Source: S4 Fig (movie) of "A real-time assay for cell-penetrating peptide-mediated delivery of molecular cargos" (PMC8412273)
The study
Cell-penetrating peptides are used to carry attached molecules across cell membranes. The authors use an adaptor, TAT-NMR-CaM (the TAT peptide fused to naked mole rat calmodulin), that binds cargo reversibly in the presence of calcium. They built a flow chamber on a confocal microscope to image cells from the moment protein is added.

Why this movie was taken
It is one of two parts (S4 and S5, probably part 1) of the assay with adaptor and cargo together, 400 nM each; other movies show cargo alone. Live baby hamster kidney (BHK) cells at 37°C are imaged at one plane, mid-depth in the cell, with a 40X objective. Blue is NucBlue (nuclei); red is presumably the dye-labelled cargo, CBS-MBP (maltose binding protein with a calmodulin binding site). By the protocol, imaging starts as protein flows in, flow stops after 1 min, imaging continues for 40 min, then a wash is filmed for 10–15 min. Which stretch this file covers, the frame interval and the scale are not stated.

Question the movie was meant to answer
Does the cargo signal in the cells change over time, and if so when and where?

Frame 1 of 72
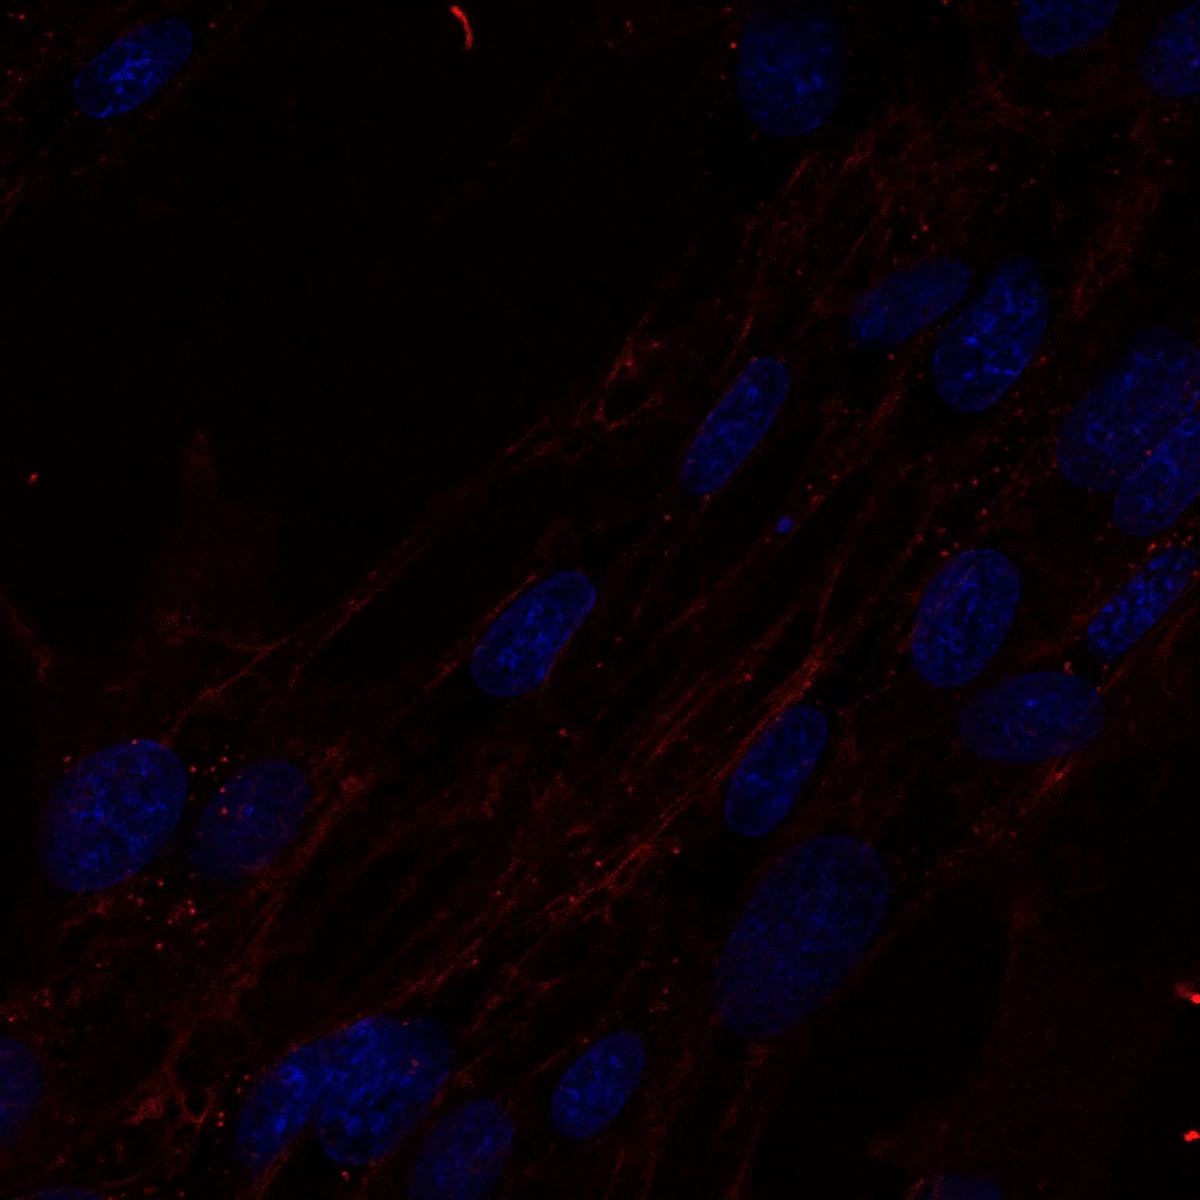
These BHK cells, fibroblast-like and packed in a loosely aligned sheet, probably already carry cargo delivered by the adaptor, and the question now is how much they keep. The companion movie S5 shows the same nuclei in the same places: its cells start with no cargo signal, then gain streaks and later puncta, and its last frame closely matches this one. This file therefore most likely follows S5 and covers the wash. In the cargo-alone control, cells show no such streaks and few puncta. In other work, TAT binds heparan sulfate on the cell surface, and removing that sugar cuts uptake [PMC5335923]; calmodulin then lets its cargo go as calcium leaves early endosomes [PMC9720253].

Cargo follows thin streaks along the cells' long axes and borders, probably membrane edges or matrix between cells that bind the positively charged complex. It also sits in scattered puncta, many beside nuclei, as expected of endosomes, although one plane cannot separate every vesicle from a surface aggregate. Cell-free space carries a faint signal like the labelled medium of S5. Nuclei, with intact interphase-like chromatin, are no brighter in the cargo channel than that medium, so cargo has not visibly filled them. This loaded state is the reference for judging what the cells retain.

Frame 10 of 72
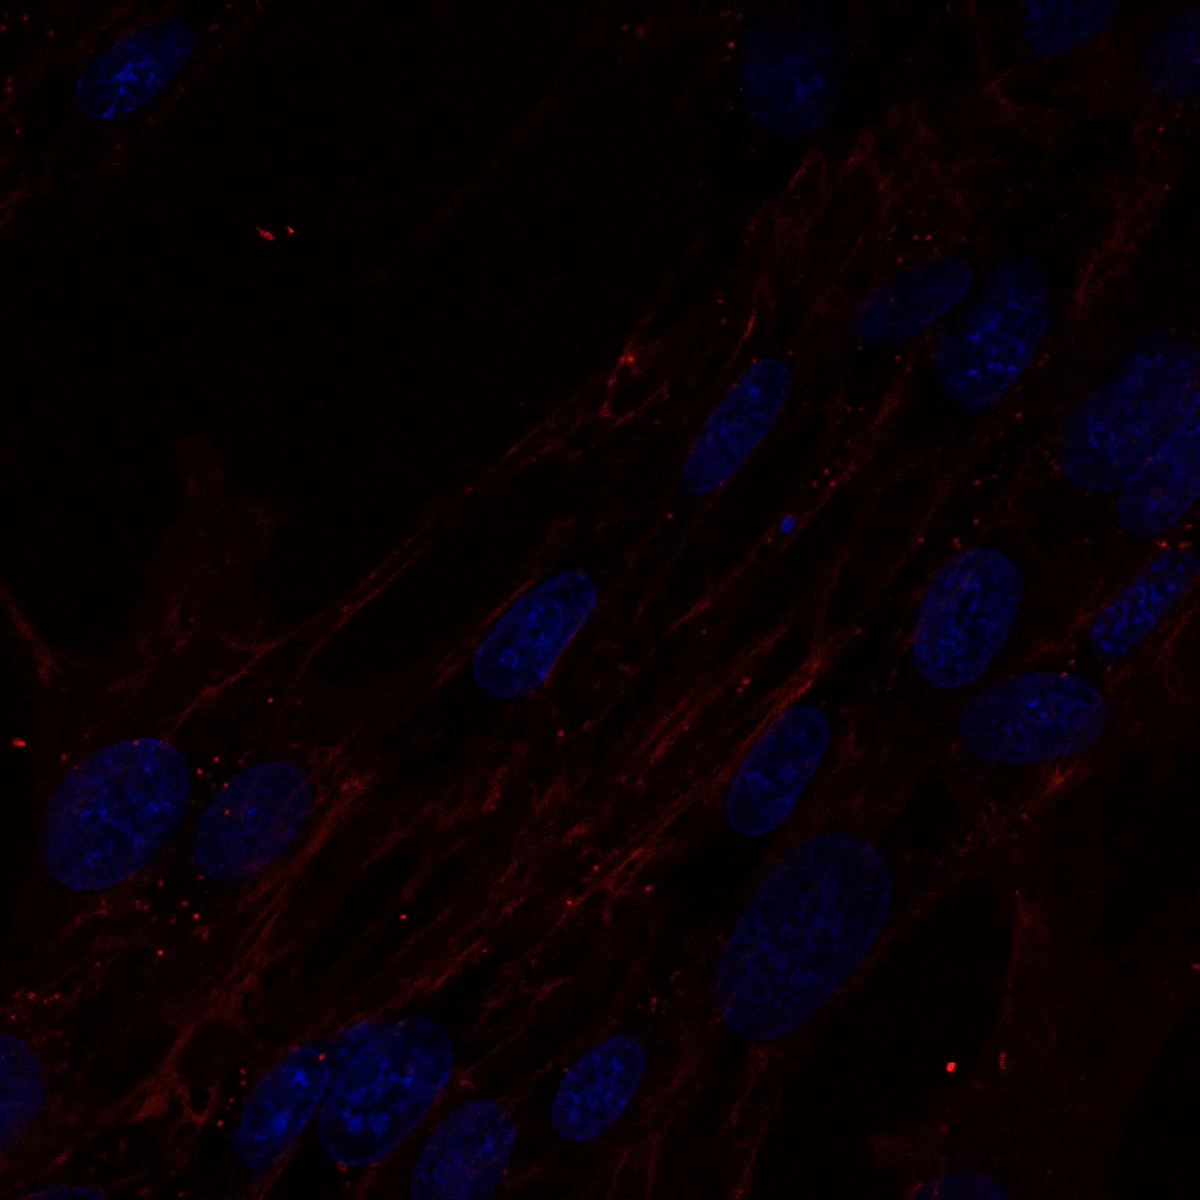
The cells hold their cargo with at most a slight gain over this interval: average cargo signal over the sheet rises by about a tenth, while the medium rises about as much in proportion. The streaks along cell axes and borders keep their shape, as expected of cargo bound to a stable scaffold such as membrane folds or matrix fibrils. Fixed cell autofluorescence is unlikely, since these cells had no such signal before the protein was added in S5. Nuclei remain no brighter than the medium, and no strong diffuse fill appears that would show cargo released into the cytosol.

The puncta beside nuclei are more dynamic: individual spots shift, fade or appear while the clusters stay put. That fits endosomes or lysosomes moving short distances, although slight focus drift, suggested by dimming of the top nucleus, could also make spots come and go.

Bright, brief specks and dashes appear at new places, including over cell-free space, so they are probably drifting protein aggregates or debris, not uptake. Similar particles drift through the cargo-alone control, so they can form without the adaptor.

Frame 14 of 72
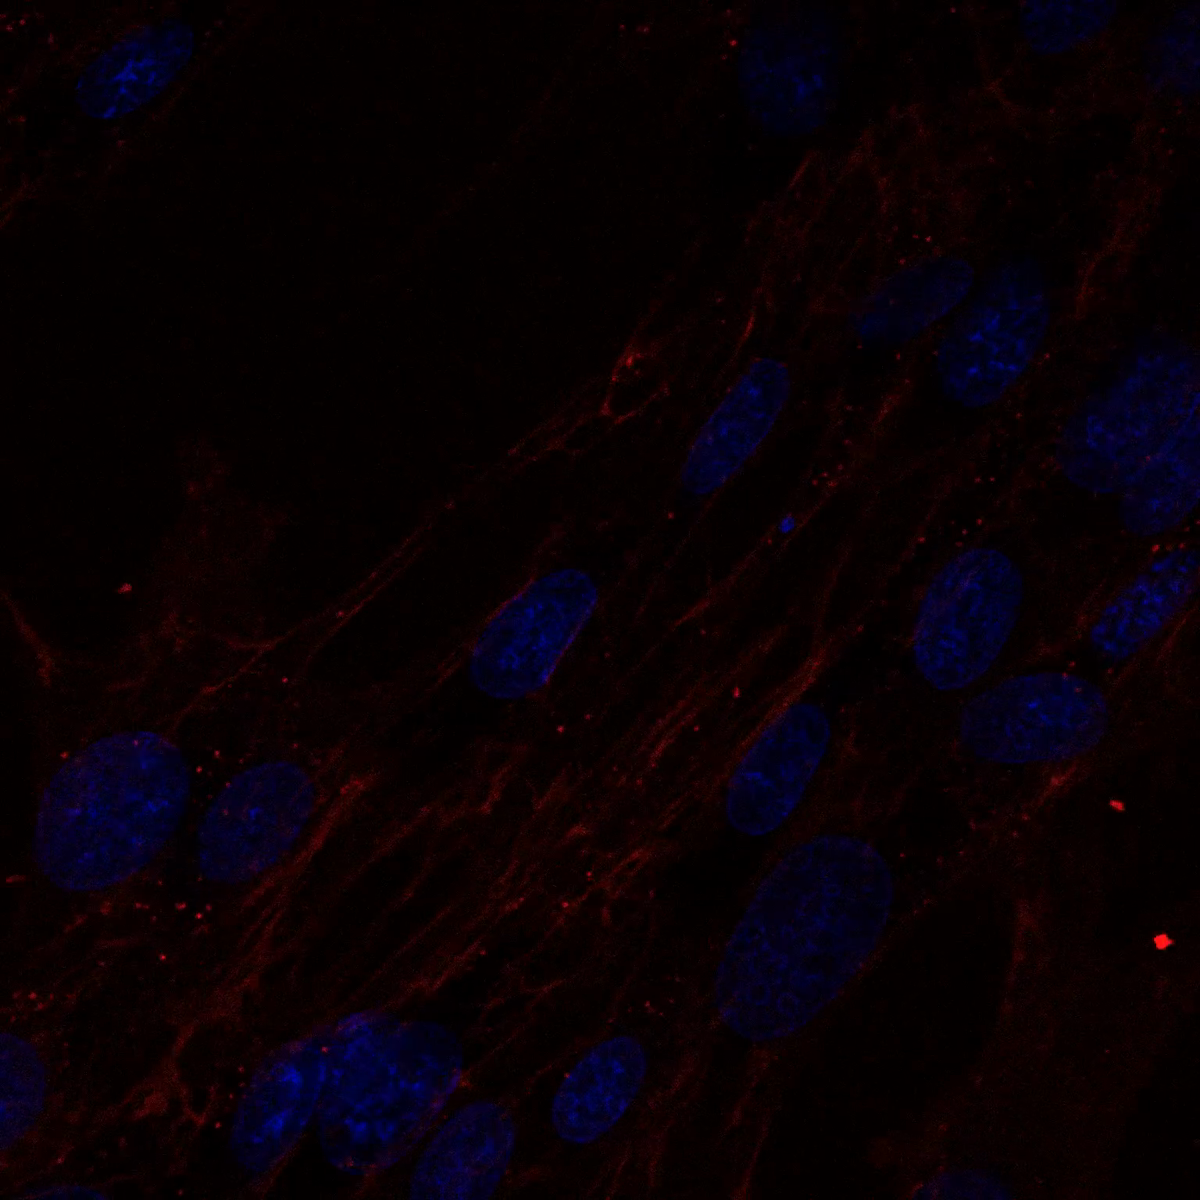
The cells keep the cargo they already carry and gain no more. Streaks along cell borders hold their pattern and brightness, and neither cytoplasm nor nuclei fill further, so the surface-bound and vesicular pools look close to steady here.

The most conspicuous change is outside the cells' own machinery. At frame 13 a ragged, bright clump appears beside the largest nucleus and is gone from that spot one frame later, while a speck over that same nucleus also lasts a single frame. Another clump lies farther along at frame 14, perhaps the same one carried on. Such brief visits argue against nuclear import and fit protein aggregates or debris moving in the medium; at least these pieces do not lodge on the cells. Whether they contain adaptor as well as cargo cannot be told.

Puncta near the paired nuclei rearrange again without clearly multiplying, consistent with existing endosomes or lysosomes being shuffled, probably along microtubules. A few nuclei shift or broaden slightly, perhaps through cell movement or a small focus change; their chromatin still looks interphase-like.

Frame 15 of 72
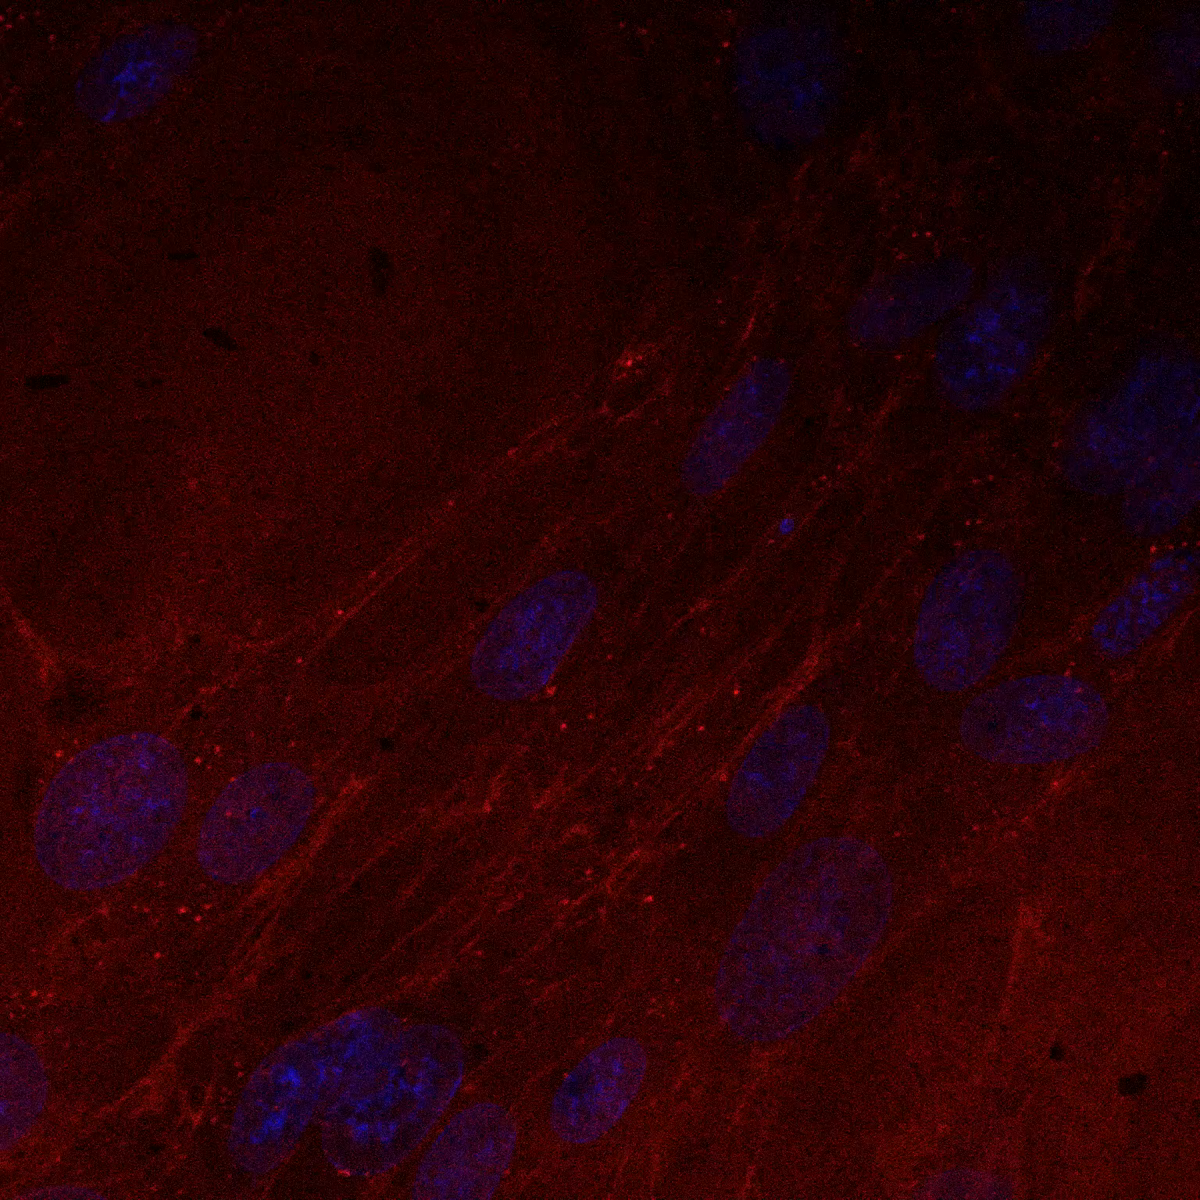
The cells probably do nothing new here; a veil of added light has appeared over them, perhaps as the chamber is handled for the wash. Within one frame the cargo channel rises over almost the whole field, strongest toward the lower right and weakest at the upper right. Free cargo in the medium is an unlikely source. The haze is about ten times brighter than the labelled medium just before it or during the incubation in S5, and a wash should not add protein. When cargo first reached the medium in S5, the cells stood out as dark silhouettes; here the signal over nuclei rises exactly as much as over the cytoplasm around them. Faint concentric bands cross the cell-free space, as interference of reflected light would make. Room light, a reflection or glow from wash fluid outside the section remain possible sources.

Sharp dark specks now dot the haze where drifting particles had looked bright, so they may be blocking that light. Underneath, the streaks and perinuclear puncta persist in place, so this frame gives no evidence of uptake or of nuclear entry.

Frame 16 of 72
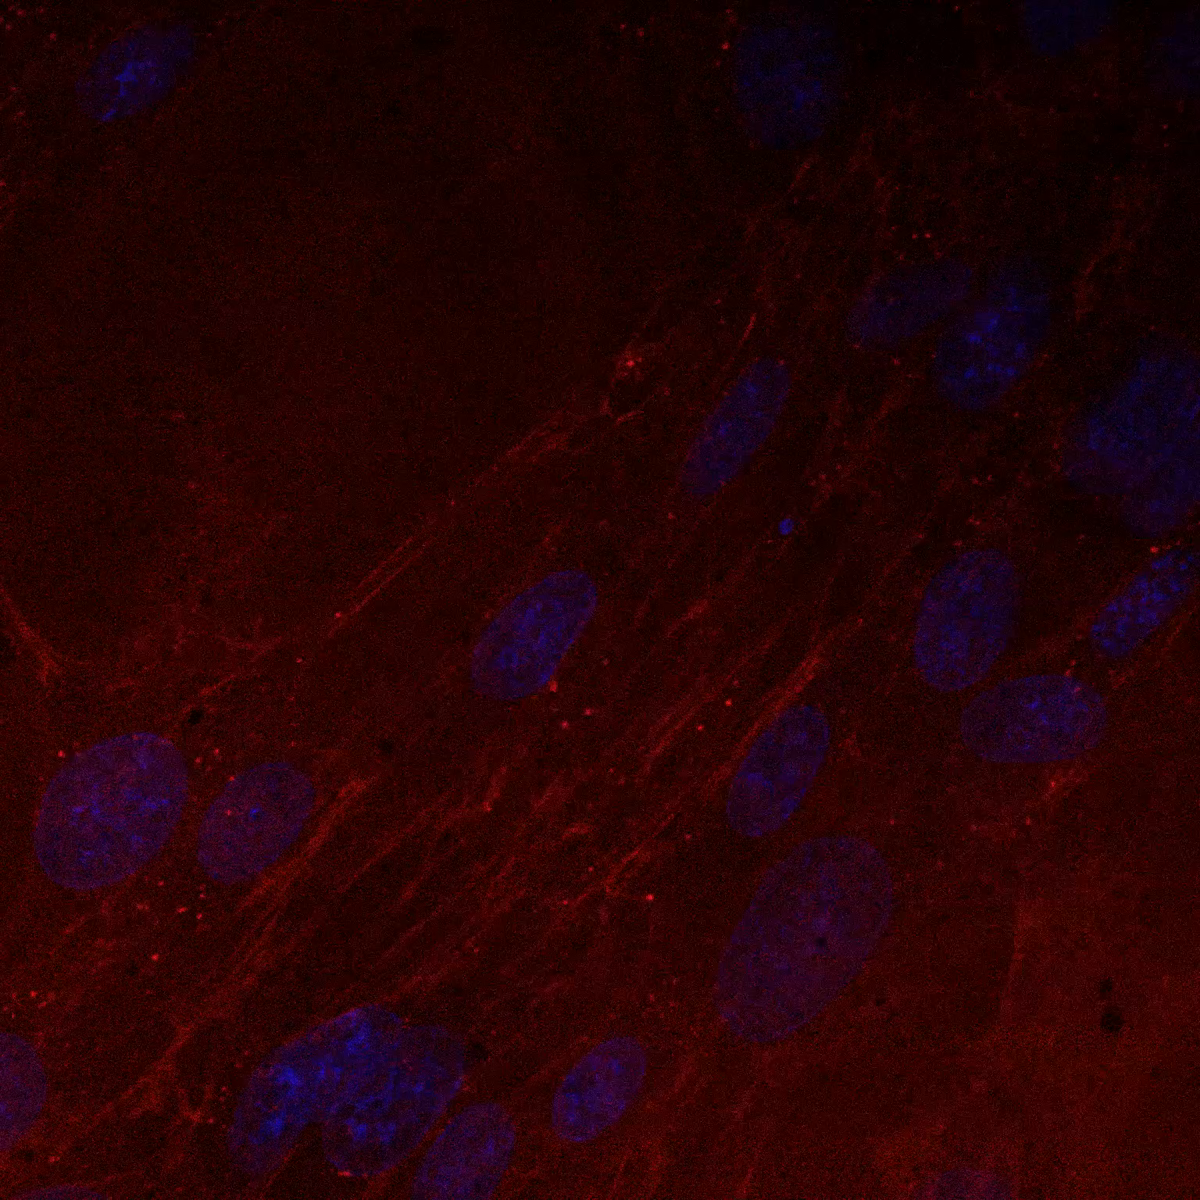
The cells keep the same cargo pattern while the added light over them eases slightly. The haze falls over the cell-free space by about a sixth and hardly at all over the sheet, remaining strongest toward the lower right. It still overlies nuclei as strongly as the cytoplasm around them, so it does not behave like protein kept outside cells, nor like cargo collecting in them. Light from outside the optical section is the better reading. NucBlue stays about as bright, so this is not a general loss of light or focus.

The dark bodies over the cell-free space have gone, and those at the lower right have changed position, as expected of debris carried by fluid. A few small dark spots near nuclei stay put, so they may be attached debris or vacuoles. Border streaks and perinuclear puncta remain at their earlier places without matching gain. The reddish veil over nuclei therefore says nothing about cytosolic or nuclear delivery.

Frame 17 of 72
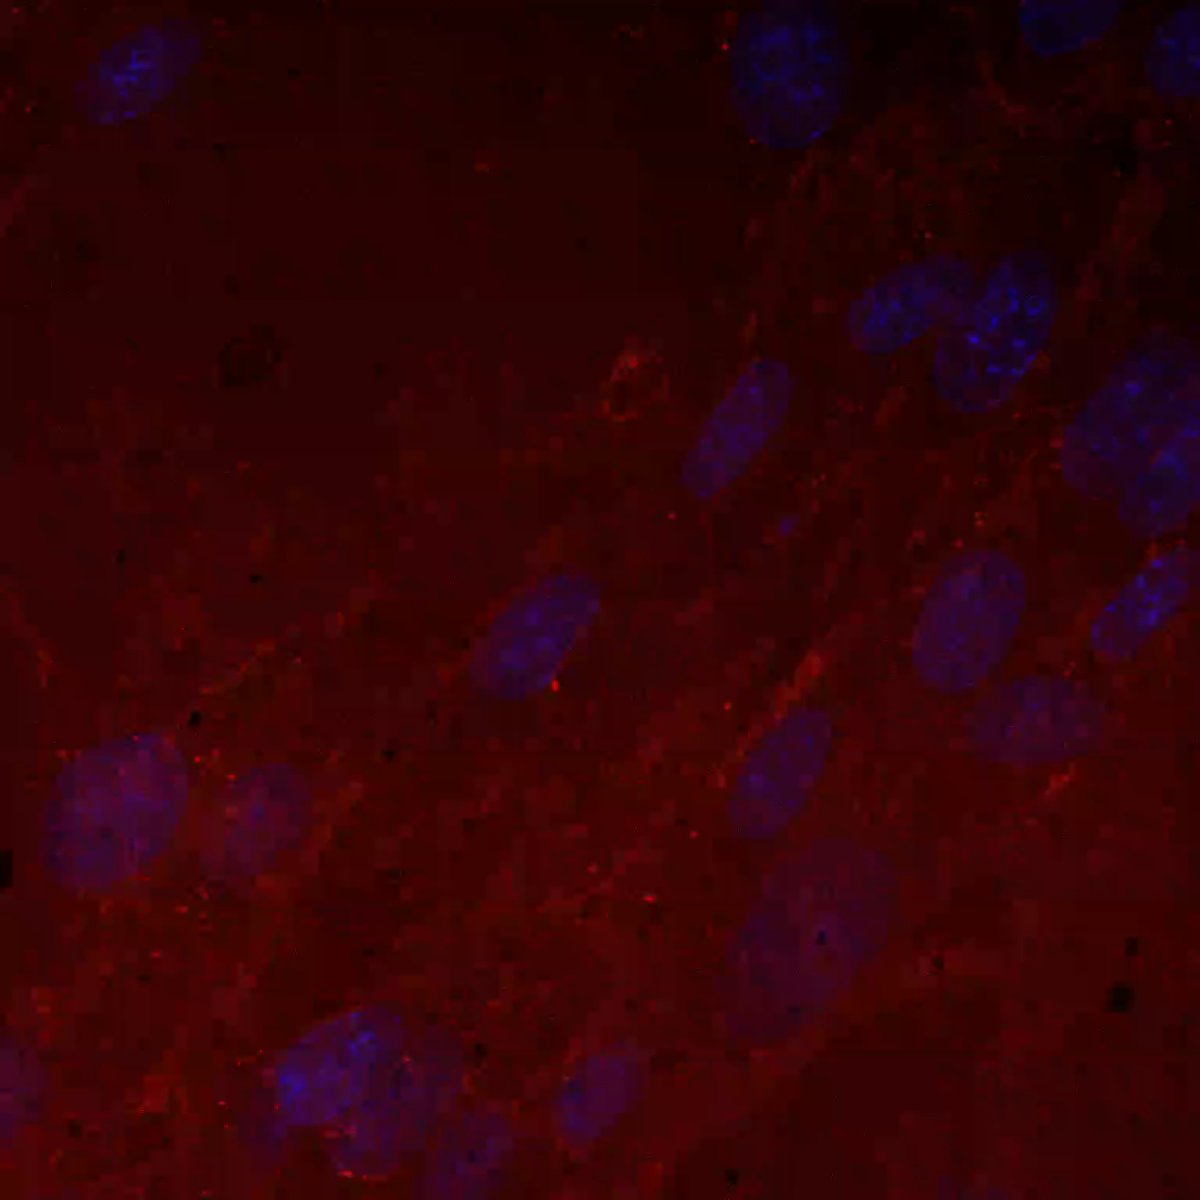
The added light over the cells rises again after its one-frame dip, while the cells show no convincing uptake. The haze now spreads more evenly, though the upper right remains darkest. Border streaks fade into it instead of brightening, and perinuclear puncta do not clearly multiply; coarse compression of this frame hides some of both.

Nuclei near the top and upper right gain much NucBlue signal while several lower ones lose it, so the sheet has probably shifted or tilted through the focal plane, perhaps from flow or pressure in the chamber. That movement accompanies the haze, but does not show that it causes it.

The haze over nuclei matches or slightly exceeds that over the surrounding cytoplasm, most at the left-hand pair. Cargo entering nuclei is an unlikely explanation, because the rise is just as sudden over cell-free space. A faint dark ring newly present there is probably drifting debris or its out-of-focus shadow.

